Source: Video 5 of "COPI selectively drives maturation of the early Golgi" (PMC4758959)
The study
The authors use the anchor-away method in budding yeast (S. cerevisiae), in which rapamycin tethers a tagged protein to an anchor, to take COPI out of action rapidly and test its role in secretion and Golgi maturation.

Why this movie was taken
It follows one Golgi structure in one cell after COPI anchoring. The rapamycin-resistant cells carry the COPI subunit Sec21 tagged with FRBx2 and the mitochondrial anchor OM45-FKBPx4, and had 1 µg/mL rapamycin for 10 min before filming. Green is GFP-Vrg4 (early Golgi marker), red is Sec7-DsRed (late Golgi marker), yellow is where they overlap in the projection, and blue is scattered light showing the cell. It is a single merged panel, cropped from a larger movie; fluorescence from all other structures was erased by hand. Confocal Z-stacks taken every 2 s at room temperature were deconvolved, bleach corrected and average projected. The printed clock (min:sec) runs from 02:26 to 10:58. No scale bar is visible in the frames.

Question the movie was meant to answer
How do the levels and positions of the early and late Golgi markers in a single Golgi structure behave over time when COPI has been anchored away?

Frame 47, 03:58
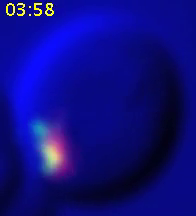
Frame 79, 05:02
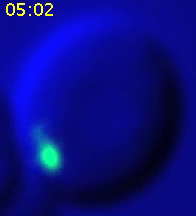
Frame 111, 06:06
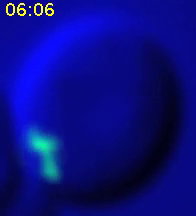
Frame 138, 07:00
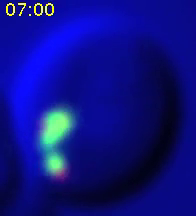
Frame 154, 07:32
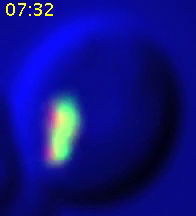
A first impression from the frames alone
Vrg4 and Sec7 amounts rise and fall together instead of exchanging. Frames: both markers shrink from about 03:38 to 04:08. Vrg4 then holds as a smaller body, enlarges visibly by 06:48-07:00, and Sec7 climbs during and after that enlargement, leaving a large body rich in both by 08:12. Established: maturation predicts opposite trends. Inference: total membrane may set late identity here, with Sec7 recruitment sustained only above some membrane size or Arf1/Rab content. Alternatively, hybrid membrane is shed and regained as whole pieces.

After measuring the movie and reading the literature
One Golgi body grows as its neighbour shrinks
In one of two yeast cells checked, both lacking working COPI, a Golgi structure lost and then regained early and late markers once each while its neighbours changed in the opposite direction, which suggests but does not prove that neighbouring structures pass material to each other.

What fails first: reciprocity in Vrg4 holds in 1 of 2 cells tested, over one loss and one gain, and does not balance step by step. The tests of transfer itself, photoconverted Vrg4 or unsaturated 3D traces in many cells, cannot be run on these files.

The observation is real in this one structure. Sec7 falls ~99% and Vrg4 ~47% around 4:00; Vrg4 creeps up for two minutes without Sec7, then both climb to 8:10, Vrg4 to ~2.7 times its minimum. Saturation makes the folds approximate, but nearly unsaturated green in Video 3 agrees. The coupling is unequal: Sec7 is all or none, Vrg4 is half kept and leads.

A general size threshold for Sec7 does not fit. Structure 1 loses all its Sec7 while larger and richer in Vrg4 than Structure 2 is when it recovers. A threshold particular to each structure is not excluded. The large Vrg4 swing is absent in 2 of 2 other structures.

Video 5 had its neighbours erased. In the unedited parent, the cell's total varies less than its parts: Vrg4 sd 34k against 105k expected if independent, Sec7 66k against 294k. Across the gain Structure 2 acquires 431k Sec7 and 128k Vrg4; the upper-left region loses 414k and 106k. Fixed boundaries keep the anticorrelation. Red links, later with faint green, join the two during much of the gain.

Against this: at the loss Structure 2 gives up 53k of Vrg4 but the rest gains 113k, and intermediate steps are also unbalanced. Lightly smoothed green correlation with the neighbour is only -0.27. There is no green link at the loss, link strength does not track Vrg4 change, and red links also occur at 2:26-3:36 and after 8:10. Sec7 returns and Vrg4 rises before links are visible. Other cells share a weak green trend. Structure 1 and its mother show no Vrg4 reciprocity.

Seen: opposite marker changes in one cell. Inferred: movement of material between its Golgi structures, about even odds, alongside the COPI-independent Sec7 cycle the authors propose. Untested: whether fusion, vesicles or cytosol carries it; projections cannot separate touching from overlap.

The paper reports Structure 2's Sec7 loss and return, shows it in Fig 9B without a trace, plots Structure 1 in Fig 9A, and suspects exchange of material. Contacts between yeast cisternae are known. What is left as new is the Vrg4 swing of Structure 2 and its neighbours' opposite change, in one cell.

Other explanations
(a) General size or membrane threshold for Sec7 (first reader's main inference): ~0.05. Against: Structure 1 loses and regains Sec7 at areas ~2000-2450, while Structure 2 regains it at 1372 (10% crossing). Display gain differs between Videos 4 and 5, so Vrg4 is compared on the shared Video 3 scale: Structure 1 stays near 250-350k even without Sec7, Structure 2 regains Sec7 at ~115-140k. Within Structure 2 the down and up crossings also differ (129k v 202k), but lag could cause that, and a threshold particular to each structure is not excluded.
(b) The paper's account alone: COPI-independent Sec7 cycling on a structure that retains Vrg4, with Vrg4 change from ordinary delivery and loss: ~0.3. For: Structure 1 and Video 9 cycle late markers with nearly flat Vrg4; slow Vrg4 rise before contact; step-wise Vrg4 imbalance. Against: the neighbour's net opposite Vrg4 change.
(c) Editing or assignment artefact: ~0.1. For: edges are subjective when structures touch (7:10-7:54). Against: fixed boundaries keep the effect; the Vrg4 minimum occurs when structures are apart.
(d) Focus, bleach correction, bleed-through: ~0.05. For: small field-wide green trend. Against: opposite change in the neighbour, bleed bound.
(e) Intact hybrid pieces shed and regained (first reader's alternative): partly compatible, contained in the best explanation. Not a full account of the loss, where ~99% of Sec7 but ~47% of Vrg4 leaves and links are red only; possible for the 7:30-7:54 gain.

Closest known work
Nearest: PMC4758959 (source, opened). Same structure, same Sec7 loss and return, exchange of material suspected. Left as new: Vrg4's fall and 2.7x rise in Structure 2 and the opposite change in its neighbours, in one cell.
PMC5047698 (Ishii 2016, opened by passages): COPI loss impairs maturation and cisternal movement; no exchange between neighbours in passages read.
PMC6504898 (Kurokawa 2019, opened by passages): yeast cisternae contact and separate, which 'could be considered as temporal continuity'; no neighbour marker budget in passages read.
PMC12458367 (2025 preprint, opened by passages): partial COPI inactivation lengthens Vrg4 residence from 94 to 140 s, Kex2 unchanged.
PMC3787390 (search result only): Golgi residents exchanged between separate Golgis in fused cells, ascribed to COPI vesicles.
PMC3874789 (Golgi enlargement in Arf-depleted yeast): cited by Ishii; not available to open.

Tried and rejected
General size or Vrg4 threshold for Sec7. Bleed-through as main cause: bounded. Mask-edge artefact: fixed boundaries keep the anticorrelation. Link strength as predictor of transfer: r 0.51 red, -0.09 green, not relied on. Second reciprocal pair, Structure 1 and its mother: Sec7 derivative r -0.44 but sd of the sum 167k against 159k for the bud alone; green r -0.02: no Vrg4 reciprocity. Video 9: r 0.08 from frame 26, -0.09 from frame 35, -0.32 in frames 70-150. Not run: unperturbed-control movies (6-8), other cell in Video 3 (upper left, middle) structure by structure, pair budgets with unsaturated red.

